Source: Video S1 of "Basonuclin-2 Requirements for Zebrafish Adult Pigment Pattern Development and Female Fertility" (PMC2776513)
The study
The authors examine bonaparte, a recessive mutation from a forward genetic screen on the adult pigment pattern, and ask how it relates to the development of the three pigment cell classes in the skin.

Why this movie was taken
To follow the same individual fish through pigment pattern metamorphosis, the change from larval to adult pattern. Left panel, labelled wild-type: a bonaparte/+ heterozygous sibling. Right panel, labelled bonaparte: a homozygous mutant sibling. Both show the flank. There is no fluorescent marker; colours are natural. Melanophores are black, xanthophores yellow or orange, iridophores iridescent. Fish were reared individually, briefly anaesthetised and imaged daily under a microscope. The series covers 20 days; no clock or scale bar is visible in the frames supplied. Images were aligned and re-scaled to control for growth, so apparent body size is not real size. The file has more distinct frames than daily images would give, so some may be interpolated (unsure).

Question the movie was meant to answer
How do the number and arrangement of pigment cells on the flank compare over time between the two genotypes?

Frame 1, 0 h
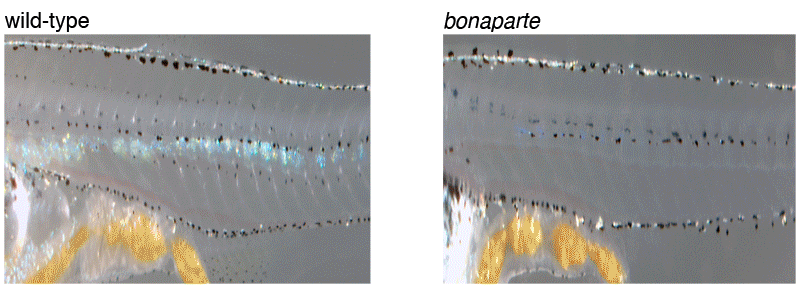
The skin of these two fish is about to replace its larval pigment pattern with the adult one. Three neural crest-derived cell classes build it: black melanophores, yellow-orange xanthophores and reflective iridophores. In other zebrafish studies, adult melanophores and iridophores arise largely from stem cells associated with peripheral nerves and ganglia, while many xanthophores descend from larval ones. Iridophores settle first near the horizontal myoseptum as the first interstripe, which helps orient the melanophore stripes above and below it. Following siblings day by day tests whether loss of bonaparte reduces the supply of these cells, their survival or their arrangement.

Both fish still carry larval stripes, with melanophores lining the dorsal and ventral margins and the horizontal myoseptum, so the mutant can make and place early melanophores and some iridophores. The wild-type has already moved further: a nearly continuous iridophore band runs along its mid-flank, and scattered melanophores sit outside the larval rows, probably early metamorphic cells. The mutant has only a faint, sparse iridescence there and few melanophores elsewhere on the flank. That may be an iridophore deficit, but a slightly younger stage could also explain it. Xanthophores are not clearly resolved in either fish; the orange loops are gut contents, probably food.

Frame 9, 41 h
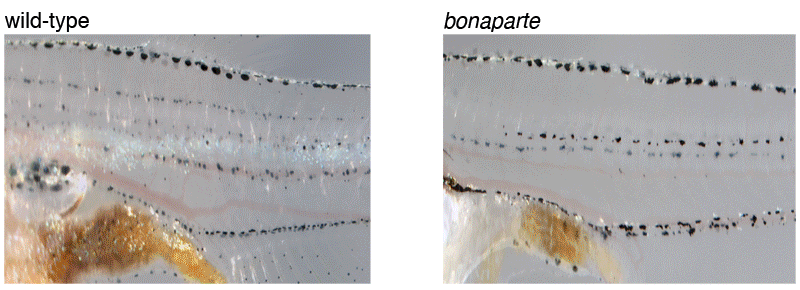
The wild-type is adding metamorphic melanophores between its larval stripes, while the mutant flank remains essentially larval. In the wild-type, small melanophores now form sparse rows over the dorsal myotomes and a more continuous line just ventral to the iridophore band. They probably include newly differentiated cells, although the series cannot show whether they migrated there or darkened in place. The iridophore band persists with a softer sparkle.

The mutant keeps strong dorsal, ventral and myoseptal larval stripes, and almost no melanophores have appeared elsewhere on its flank. Its faint mid-flank iridescence is no longer visible, but the illumination has become much brighter and dulls the wild-type band too, so weak iridophores could be hidden rather than lost. Its paler second myoseptal row is probably the opposite side's larval stripe seen through the transparent body, because the sharp and pale rows have swapped order since 0 h, as a slight tilt would cause. The early melanophore difference is therefore holding, while the iridophore difference is less secure; delayed development remains possible.

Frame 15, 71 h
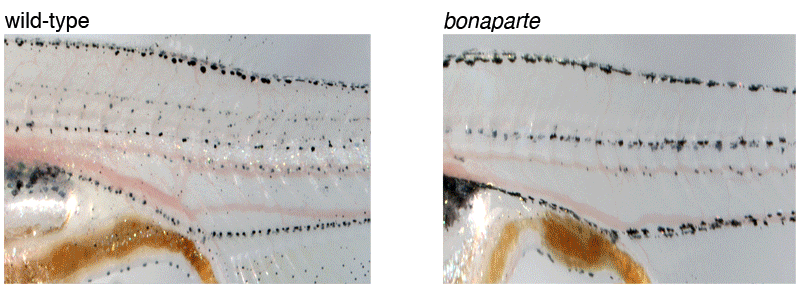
The wild-type is still filling its flank with small metamorphic melanophores, which are now dispersed between the larval rows as well as along them, especially over the dorsal myotomes. Its iridophore band has broken up into scattered glints, but iridescence over the gut dims too, so changed lighting or angle is more likely than cell loss.

The mutant's dorsal flank remains almost bare. Its two myoseptal rows now nearly coincide, supporting the reading that one was the opposite side's larval stripe. A sparse line of small melanophores has become visible farther ventrally, along a blood vessel in the posterior flank. These may be a few late-differentiating cells, or deeper cells revealed by the tilt. Its larval melanophores look broader, probably from melanosome dispersal rather than added cells. The mutant can therefore keep larval melanophores while falling further behind in metamorphic ones, though delay is not excluded. The gradual fades between images look like blending, so they do not time differentiation.

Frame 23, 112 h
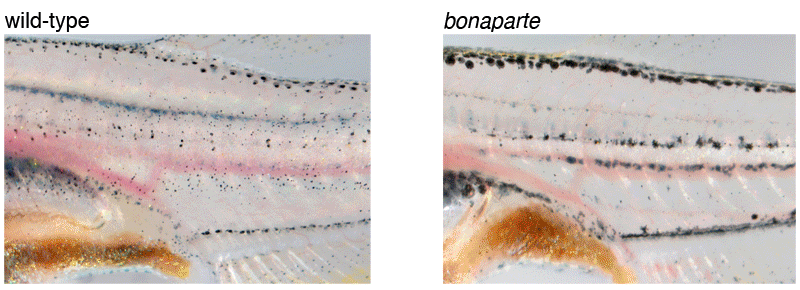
The wild-type is expanding its metamorphic melanophore population, while the mutant adds such cells from a much smaller base. In the wild-type, small melanophores now scatter across the flank above and below the midline, mostly outside the larval rows; in matched posterior flank areas it shows about twice as many melanophores as the mutant. The soft, bluish dark line above them probably marks deep melanophores near the spinal cord, blurred by overlying muscle, rather than an adult stripe.

In the mutant, a thin row of tiny melanophores has appeared over the dorsal myotomes, and others dot the ventral flank. The row along the posterior vessel has become conspicuous, but its broad cells resemble larval melanophores, so tilt or melanosome dispersal may explain much of it. Between that row and the myoseptal row, a narrow strip now sparkles pale, probably the mutant's first metamorphic iridophores. The wild-type shows only scattered glints there, so lighting angle still limits any comparison.

The mutant's anal fin rays are now visible, so its body is maturing. The wild-type already had more dispersed melanophores at 71 h, when its rays were similarly faint; this weakens simple delay as the whole explanation. Yellow along the mutant's dorsal margin is probably xanthophores.

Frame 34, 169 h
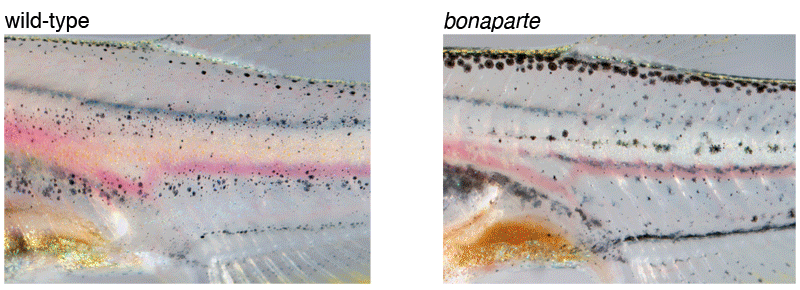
The wild-type is now sorting its metamorphic melanophores into stripes, while the mutant adds them without comparable order but gains an iridescent mid-flank strip. In the wild-type, melanophores thicken into two bands, one dorsal to the horizontal myoseptum and one ventral along the major vessels and above the gut, leaving the strip between sparse. That strip gains a yellow-orange haze and fine specks, probably differentiating xanthophores marking the first interstripe. The stripe melanophores also look larger, through growth or melanosome dispersal. Daily images cannot separate cell movement from local addition and loss here.

The mutant's flank is no longer almost bare: small melanophores dot it dorsally and ventrally. Around its persistent myoseptal clumps, a granular pale strip brightens by 169 h, probably iridophores. The mutant therefore appears to start a first interstripe, later than the wild-type, although lighting exaggerates its brightness. No yellow-orange haze joins it. This fits repeated imaging of mutants in the same gene, bnc2 (PMC4058085), which have fewer iridophores and delayed interstripe xanthophores (PMC3667786). Local patterning cues may thus be weakened rather than absent.

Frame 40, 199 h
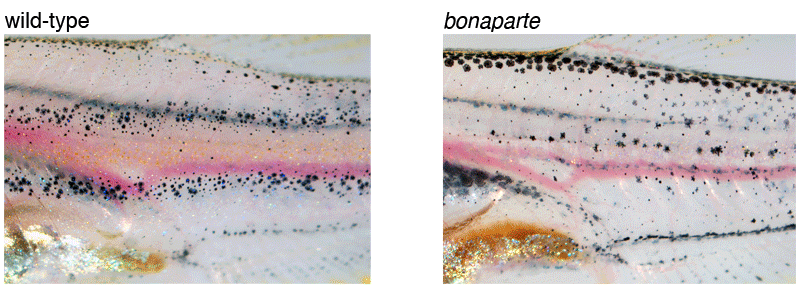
The wild-type is consolidating its first two adult stripes, whereas the mutant is adding melanophores without gathering them into stripes. In the wild-type, melanophores crowd together dorsal to the interstripe and along its ventral edge, and many look larger and darker, so recruitment probably combines with cell growth or melanosome dispersal. Few melanophores remain in the interstripe, where yellow-orange specks sharpen into what are probably more heavily pigmented xanthophores. Blue glints among the ventral stripe melanophores may be iridophores joining the stripe, though viewing angle affects them.

The mutant's dorsal flank carries more small melanophores posteriorly, but large ones still occupy the would-be interstripe, where no comparable orange band forms. The pale iridescent strip around them peaks near 174 h and then dims to fine glints as the field brightens, so lighting is a likelier cause than sudden iridophore loss. Its strong dorsal larval row persists, while the row near the anal fin base looks thinner, through melanosome aggregation, tilt or cell loss. Bright iridescence over its gut confirms that iridophores are not absent everywhere. Melanophore and iridophore supply therefore both seem reduced rather than abolished, with weak organisation. Delay cannot yet be ruled out.

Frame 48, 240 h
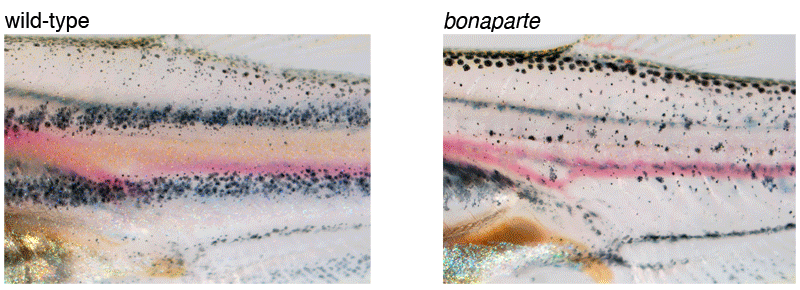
The wild-type has closed its first two adult stripes into nearly continuous bands, while the mutant begins to shift its pigment away from the midline. Many wild-type stripe melanophores change from compact spots to broad, overlapping, branched shapes, most sharply by 214 h, so melanosome dispersal or cell spreading explains much of the darkening. The gaps between clusters then fill, probably with added or enlarging cells too; slight blur at 240 h exaggerates their merging. Few melanophores remain in the interstripe, where the orange xanthophore haze looks more even. Bright specks appear beneath the ventral stripe by about 224 h, probably the first iridophores of a second interstripe. Melanophores also line up along the anal fin rays.

In the mutant, the large myoseptal clumps lose roughly 40% of their pigmented area, probably as larval melanophores shrink or disappear, while small melanophores keep being added and larger ones gain pigmented area dorsal to the midline and along the ventral vessels. A faint, broken stripe-like arrangement is thus emerging, though many cells remain scattered. The dorsal larval row persists, and neither an orange interstripe nor comparable fin ray melanophores appear. Organisation therefore seems weak rather than absent, and too few cells, missing local cues or both could explain it.

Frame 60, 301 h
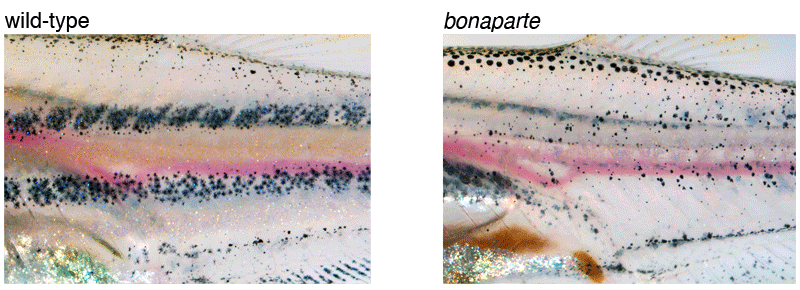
The wild-type is maintaining its two adult stripes while extending the pattern ventrally, and the mutant clears most large melanophores from its midline. Wild-type stripe melanophores look more branched by 301 h, consistent with melanosome dispersal. Regular oblique gaps sharpen between their clusters, most clearly in the dorsal stripe; developing scales or myotome boundaries may space them, though scales are not resolved. The interstripe stays orange and nearly free of melanophores. Iridescent specks multiply beneath the ventral stripe, peaking near 275 h, probably iridophores of a second interstripe, although lighting affects their brightness. Melanophores also form darker bars in the anal fin. Small dorsal flank melanophores shrink without clearly becoming fewer, as pigment aggregation would cause.

In the mutant, pigmented area along the myoseptum more than halves, leaving small groups of melanophores dorsal to it and along the ventral vessels: two fragmentary stripes. A broad clump between the forked midline vessels resolves into a few compact cells, so melanosome aggregation fits better than its loss. Faint lilac and gold patches recur along the midline, probably sparse iridophores with a few xanthophores, but no continuous orange interstripe forms. The dorsal larval melanophores begin to shrink, by roughly a quarter in total area.

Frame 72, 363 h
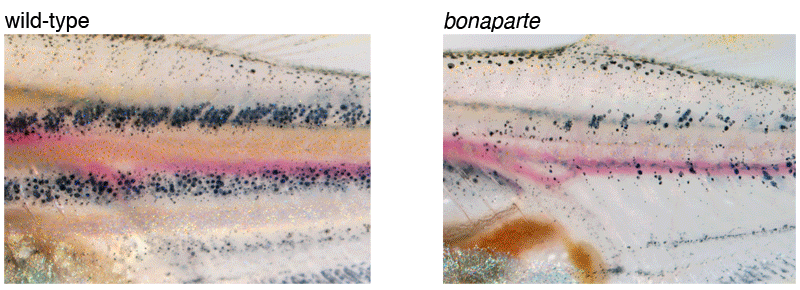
The wild-type is extending its adult pattern ventrally while holding its two stripes, and the mutant is sharpening its broken melanophore clusters while its larval melanophores fade. Wild-type stripe melanophores round up from branched to compact shapes, most clearly at 352 h. They keep their clustered positions, so this is probably melanosome aggregation and the wider gaps need not mean cell loss. Orange specks sharpen in the first interstripe, and a fainter orange tint joins the iridescence beneath the ventral stripe, consistent with xanthophores adding to a second interstripe. Below it, melanophores scatter more broadly near the anal fin base, probably beginning another stripe.

In the mutant's posterior flank, clusters dorsal to the midline and along the ventral vessels broaden by about 326 h, with few melanophores between. Over the same interval the ventral larval row drops to about a fifth of its dark area, the dorsal larval row continues to shrink, and small ventral flank melanophores become sparser. Opposite changes in one fish argue against a uniform pigment response; gradual larval cell loss is likely, though cell types may differ in melanosome control. Melanophore number has also nearly levelled off, which weakens simple delay. No comparable orange interstripe or ventral iridescence forms.

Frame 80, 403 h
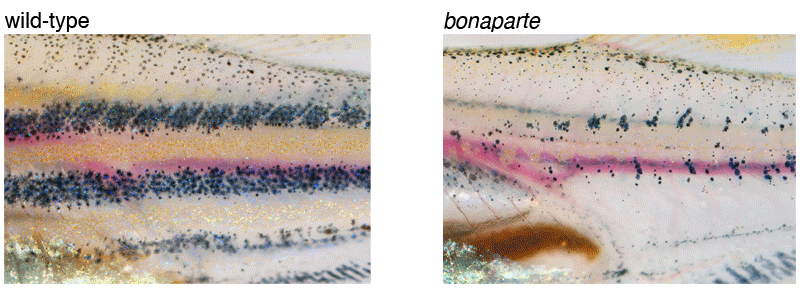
The wild-type is now assembling a third melanophore stripe, while the mutant's body stripes stay fragmentary. Melanophores scattered above the wild-type's anal fin gather into a darker band without a clear rise in number, separated from the ventral stripe by a second interstripe where yellow specks and iridescence become denser, consistent with xanthophores and iridophores joining it. In the two older stripes, melanophores regain branched outlines by about 372 h while keeping their clusters, so renewed melanosome dispersal explains much of the filling. Blue glints again increase among them by 398 h; they are probably stripe iridophores, although lighting affects their visibility.

The mutant keeps its posterior clusters, and the well-formed dorsal ones repeat about once per myotome, as do the gaps in the wild-type's dorsal stripe. Segmental muscle boundaries, nerves or vessels could supply this shared spacing. Orange specks now appear along the mutant's midline, probably late xanthophores, making a weak interstripe. Its dorsal larval row stays small although the cluster melanophores spread, and small melanophores dot the flank below. Melanophores form clear bars in its anal fin, so fin patterning is at least partly spared, as reported for bonaparte and other iridophore mutants (PMC3711038). Its defect therefore looks regional rather than a general delay.

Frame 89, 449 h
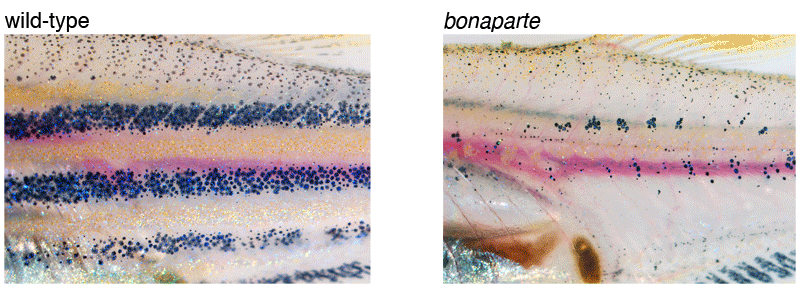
The wild-type is consolidating its third melanophore stripe, while the mutant's melanophore pattern gains no new order. Wild-type melanophores above the anal fin become larger and darker, and by 449 h they form a thicker though still broken band, probably through growth plus added cells. Melanophores in the two older stripes round up into separate compact discs and blue glints among them become abundant, consistent with iridophores overlying stripe melanophores, as in other zebrafish (PMC4058085), although lighting contributes. Both interstripes stay clear and orange-yellow.

The mutant's melanophores also contract by about 419 h, in the flank clusters and over the body cavity. Such synchrony fits melanosome aggregation, a reversible response to light or handling, better than widespread death. Its clusters keep their places, but some posterior ones look smaller, and its dorsal larval row is now reduced to small dots, so some cell loss is possible.

Blue glints sit on many of the mutant's clustered melanophores, probably a few stripe iridophores. Orange specks over its midline and dorsal flank become more obvious, probably xanthophores. All three cell classes therefore reach the mutant's flank, but too sparsely for continuous stripes or a dense interstripe, consistent with weakened local cues.

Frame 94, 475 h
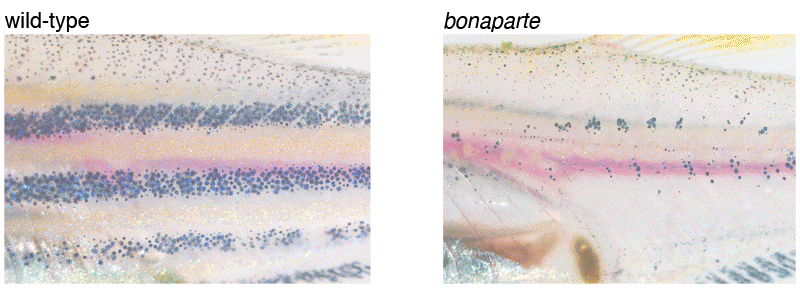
Neither fish visibly changes its pigment pattern over this interval. Every melanophore cluster, gap and glint keeps its place while skin, vessels and gut pale together, so the whole image is fading out; this is not melanin loss or cell death, and it gives no evidence about a further day of development.

The pattern left at the end is therefore that of 449 h. The wild-type has two dense melanophore stripes and a broken third, separated by interstripes rich in xanthophores and, at least ventrally, iridescence. The mutant has broken rows of melanophore clusters on either side of a midline strip with sparse orange xanthophores, and only scattered flank iridophore glints, yet keeps a silvery body cavity lining and anal fin bars.

The bonaparte defect thus looks regional, involving both fewer adult pigment cells and weaker organisation. Iridophore shortage could explain part of this, but the series cannot separate failed production from poor survival, or show which cells need the gene.

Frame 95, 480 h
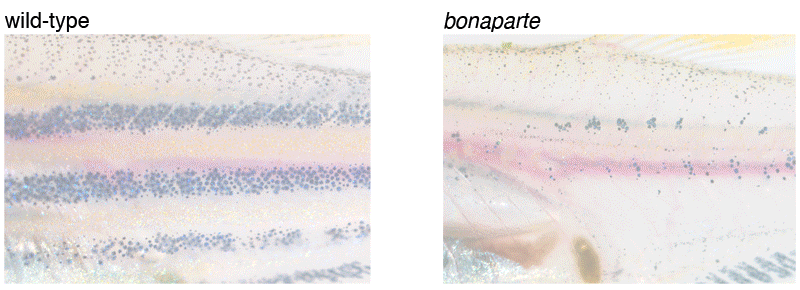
Neither fish changes its pigment pattern here. In the wild-type, each melanophore cluster keeps its outline and the oblique gaps beside it, and the blue glints among the stripe cells and the orange xanthophore specks between stripes stay in place. In the mutant, the few posterior melanophore clusters and the anal fin bars also hold their positions. Melanin, blood and gut contents pale together in both animals as the closing fade continues, so this is not pigment loss, and the interval adds no developmental time.

The series therefore ends with the wild-type's ordered stripes beside the mutant's sparse, repeated clusters. Because the mutant did make late melanophores, some xanthophores and a few flank iridophores, the gene is probably not essential for any of these fates, but is needed for their normal numbers or organisation. The movie cannot show where it acts; in other work, genetic mosaics placed bnc2 function outside the melanophores, in their surroundings (PMC3667786).

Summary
Zebrafish replace larval pigment rows with adult stripes as neural crest-derived melanophores, xanthophores and iridophores differentiate, settle and influence one another's positions. At 0 h both fish had larval melanophore rows, but only the wild-type had a strong mid-flank iridophore band. By 41–112 h the wild-type had scattered metamorphic melanophores across its flank, about twice as many as the mutant in matched areas. The mutant gained a pale, sparkling mid-flank strip, probably sparse iridophores, at about 97–174 h. From 169 to 240 h wild-type melanophores consolidated into two stripes around a xanthophore-rich interstripe. Iridescence, from about 224 h, and then probable xanthophores formed a second ventral interstripe, and a third stripe gathered by 403–449 h. The mutant's melanophore number levelled off after about 250–326 h. From 199 to 301 h its midline lost most large melanophores, leaving two broken rows of clusters; a weak scatter of probable xanthophores between them became clear by 398 h. Melanophores in both fish switched between branched and compact shapes, probably through melanosome movement, so darkness did not simply track cell number. The closing fade (475–480 h) added no development.

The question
The movie answers this partly. The difference in arrangement is clear: the wild-type builds ordered stripes and interstripes (240 and 403 h), whereas the mutant has broken clusters and no dense interstripe. Flank melanophores are roughly half as many in the mutant at 112 h and less than half at 449 h, although overlap hides some wild-type cells. Iridophores and xanthophores are reduced but present; lighting makes them hard to count. A mere delay is unlikely, since mutant melanophore number levels off, but is not excluded. With one fish per genotype and no cell tracking, the movie cannot separate failed production, poor survival and misplacement. Other work on this gene, bnc2 (PMC4058085), reports death of all three pigment cell classes, few iridophore precursors and a requirement outside the melanophores (PMC3667786).

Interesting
The mutant's well-formed dorsal clusters repeat at about one myotome length, and the oblique gaps in the wild-type dorsal stripe have nearly the same spacing. Scarce cells may reveal a segmental cue from muscle boundaries, nerves or vessels. Confidence is moderate for the spacing, low for the cue; mapping clusters against labelled nerves, muscle boundaries and scales would test it.

Large dorsal larval melanophores remain prominent in the mutant at 240 h but are reduced to small dots by 403–449 h, and the ventral larval row fades sharply by 326 h. Cluster melanophores spread at 326 and 398 h while these rows stayed small, so uniform pigment aggregation is an unlikely explanation. Delayed larval cell turnover is plausible but unproven. Photoconverting larval melanophores, labelling cell death and imaging after epinephrine, which aggregates melanosomes, would test it.

The mutant keeps anal fin bars and a silvery body cavity lining (403 h) although its flank iridophores are sparse. Normal fin stripes are reported for bonaparte (PMC3711038), so the gene may supply a flank-specific environment. In bnc2 mutants, Kit and Csf1 ligand expression is reduced in body skin but not detectably in fins (PMC3667786), which fits. Confidence is high for the sparing, moderate for the mechanism; regional restoration of gene expression would test it.

